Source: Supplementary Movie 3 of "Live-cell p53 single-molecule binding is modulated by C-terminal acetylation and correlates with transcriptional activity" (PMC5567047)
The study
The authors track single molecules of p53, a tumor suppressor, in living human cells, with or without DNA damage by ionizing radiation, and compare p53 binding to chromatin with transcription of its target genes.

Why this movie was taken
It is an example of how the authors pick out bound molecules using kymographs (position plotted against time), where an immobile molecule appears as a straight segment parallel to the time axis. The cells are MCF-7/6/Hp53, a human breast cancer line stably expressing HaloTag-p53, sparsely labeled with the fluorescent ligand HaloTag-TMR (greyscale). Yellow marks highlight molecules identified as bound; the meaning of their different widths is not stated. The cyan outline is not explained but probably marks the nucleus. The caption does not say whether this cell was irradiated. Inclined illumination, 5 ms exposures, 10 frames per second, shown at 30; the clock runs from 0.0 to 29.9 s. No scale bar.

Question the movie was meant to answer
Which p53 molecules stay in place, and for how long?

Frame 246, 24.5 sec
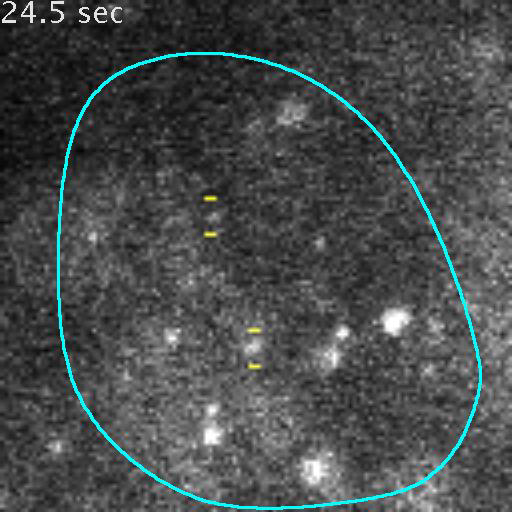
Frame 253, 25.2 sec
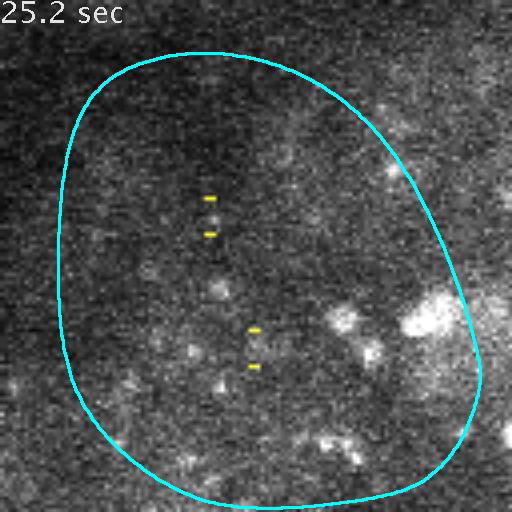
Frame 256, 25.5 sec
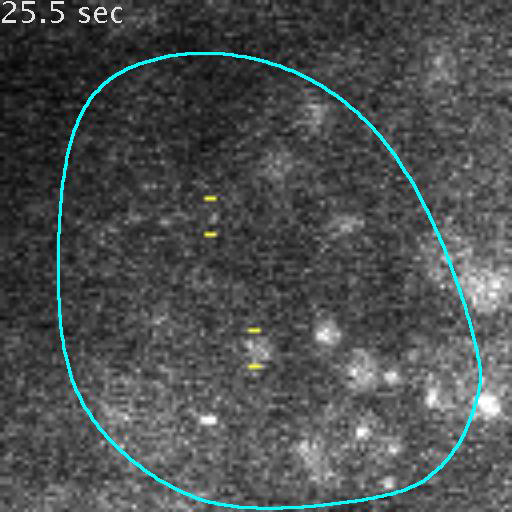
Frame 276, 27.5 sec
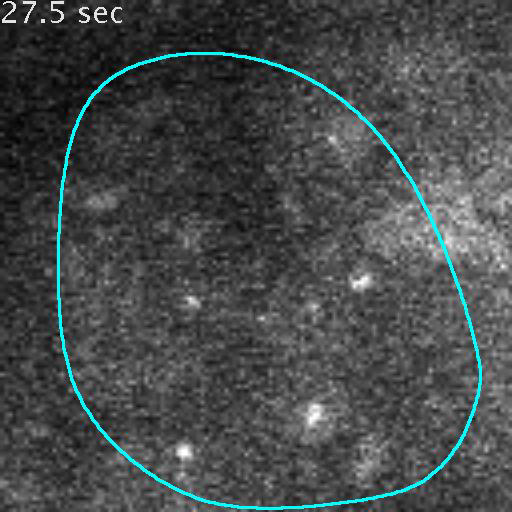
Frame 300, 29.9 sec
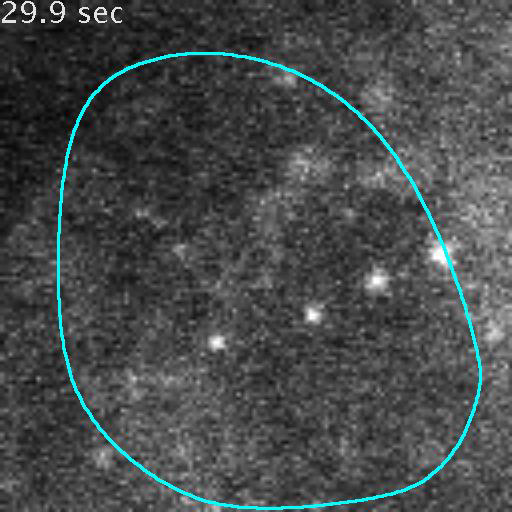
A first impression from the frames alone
The last two bound p53 molecules are lost almost together, after dimming in the same period. Seen: both sites are weak around 25.2–25.5 s and both recover. Both are last clear at 26.3 s. The lower site is at background at 26.4 s and the left-hand site by 26.5 s, after which the lower site keeps a weak, ragged signal until 27.3 s. The right-hand and uppermost molecules were also lost close together (17.4 and 17.8–18.0 s). Inference: independent release or bleaching of two molecules would rarely coincide to about 0.1–0.2 s within 30 s. A shared cause, such as a small focus shift, nuclear rocking or a large-scale chromatin movement in depth, could end both stays while p53 remained bound. The ragged late signal at the lower site suits defocus. Against this, compact spots elsewhere are still sharp, so the field did not leave focus as a whole. Two pairs are few, and the pairing was noticed afterwards.

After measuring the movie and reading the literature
Two bound p53 spots vanish almost together
In one nucleus, two long-bound p53 spots several micrometers apart go dark within about 0.2 seconds of each other, while four of four other still spots measured across that moment show no significant change, so a shift of the whole nucleus out of focus is unlikely and coincidence is favored but not proven.

How long p53 stays on chromatin is read from when a still fluorescent spot disappears. That may happen because p53 leaves, its dye bleaches, or its stretch of chromatin leaves the focal slice. The first reader noticed that the last two marked spots vanish almost together and suggested the third cause. The test that would decide this, an axial reference or histone control across many nuclei, cannot be run on these movies.

The coincidence is there, once, in one nucleus. Both sites are above background in frame 264. The lower falls from 167 to 17 in frame 265; the left falls from 96 to 29 and reaches background in 266. The lower site keeps a broad, weak signal until 273, and the authors' marks place the two ends seven frames apart.

Dimming in step is not there. The lower spot is weakest near frame 254 and recovers by 258-260, while the left is weakest at 256-260. Their intensities are uncorrelated over 208 frames.

The most informative comparison uses still spots that the authors did not mark. Four of four show no significant change across the event, whereas both lost sites do. The strongest holds at 69 units until 273; a fainter one, between 1 and 2 micrometers from the left site, lasts to the end (scale inferred). Three of the four are faint, and all were chosen because they were visible around the event. They argue against a shift of the whole nucleus, and do not exclude movement of a region that spares them. Coherent chromatin motion over micrometers is known.

Several counts weaken a pure-chance reading. Some pair within one frame arises in 9.6% of random draws, but both observed pairs together in only 1.1% (2.8% with the authors' marks), a statistic chosen after looking. A wider list of 31 losses here gives 9 close pairs against 4.7 expected (p = 0.046). The brightest unmarked spot and the lower residual end together near 274, and the left site's reappearance falls within seven frames of the right and top losses. On the other side, five other movies pooled give 31 close pairs against 27.9 (p = 0.29).

In the text and figures examined, the paper does not compare end times within a nucleus; that spots can be lost by bleaching or defocus is standard caution. I conclude that a shared focus shift is not supported, chance is favored at about 70%, and the cause of each loss is untested.

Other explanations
1. Whole-nucleus or stage focus shift: about 4%. A shift of everything should affect all still spots; 4 of 4 show no significant change, w3 being the strongest case. No jump in mean brightness or fine-detail contrast at 264/265. Sharp moving spots are weak evidence, since they sample every depth (inference).
2. Regional chromatin movement in depth carrying these two sites: about 10%. Not excluded; the residual at the lower site is broad and points (c) and (d) above would suit it. Against: the sites are about 140 display px apart (roughly 5 micrometers at about 4 display px per 145 nm camera pixel; scale inferred), while w1, about 1.7 micrometers from the left site, stays. The change must occur in 0.1-0.2 s without correlated dimming beforehand.
3. Coupled release of p53 or a shared biochemical trigger: about 3%. Untested; no evidence for it.
4. Illumination or display artifact: about 3%. No outlier at 264-266 and other spots keep their brightness.
5. Not really simultaneous, because the lower residual is the same molecule still bound until 273: about 10%. It could instead be a second dimmer fluorophore or passing molecules; the data do not separate these.

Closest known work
Nearest opened: PMC10212543 (passages), which states that spots may disappear by dissociation, photobleaching, defocalization or tracking errors, and that a histone control corrects this. Same concern; simultaneous endings are not treated in the passages read. What is left as new is one coincidence in one nucleus, with no demonstrated cause.
PMC5482060 (passages): steroid receptor dwell times corrected for bleaching per movie; no coincidence test seen.
PMC9225503 (passages): coherent motion of RNA polymerase II over about 1 micrometer and correlated chromatin domains up to several micrometers. Makes regional movement conceivable, but concerns flow fields, not loss of bound molecules.
PMC10575952 (abstract only): p53 search imaged with multifocal DNA density.

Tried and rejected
Intensity correlation: of six pairs of marked sites only top-left is positive after detrending (p = 0.010). Loose loss detectors found over 100 events in this movie and were dropped; they gave p = 0.003 for Movie 2 losses, under a null that ignored bleaching, which became 0.26 with local jitter. A stricter detector recovered the losses at 118, 175, 179, 265 and 265 but gave apparent clustering in two H1299 movies (p = 0.013, 0.026), with events at identical positions where the clock is drawn; after masking the clock and requiring separate sites this became 0.28 and 0.63. Several detector versions were run, so the p = 0.046 in the main movie is not corrected for choice. That surviving sites hold steady at the earlier losses was read from the traces, not tested. A check returned nothing. Searches found no report of synchronous loss of bound transcription factors.

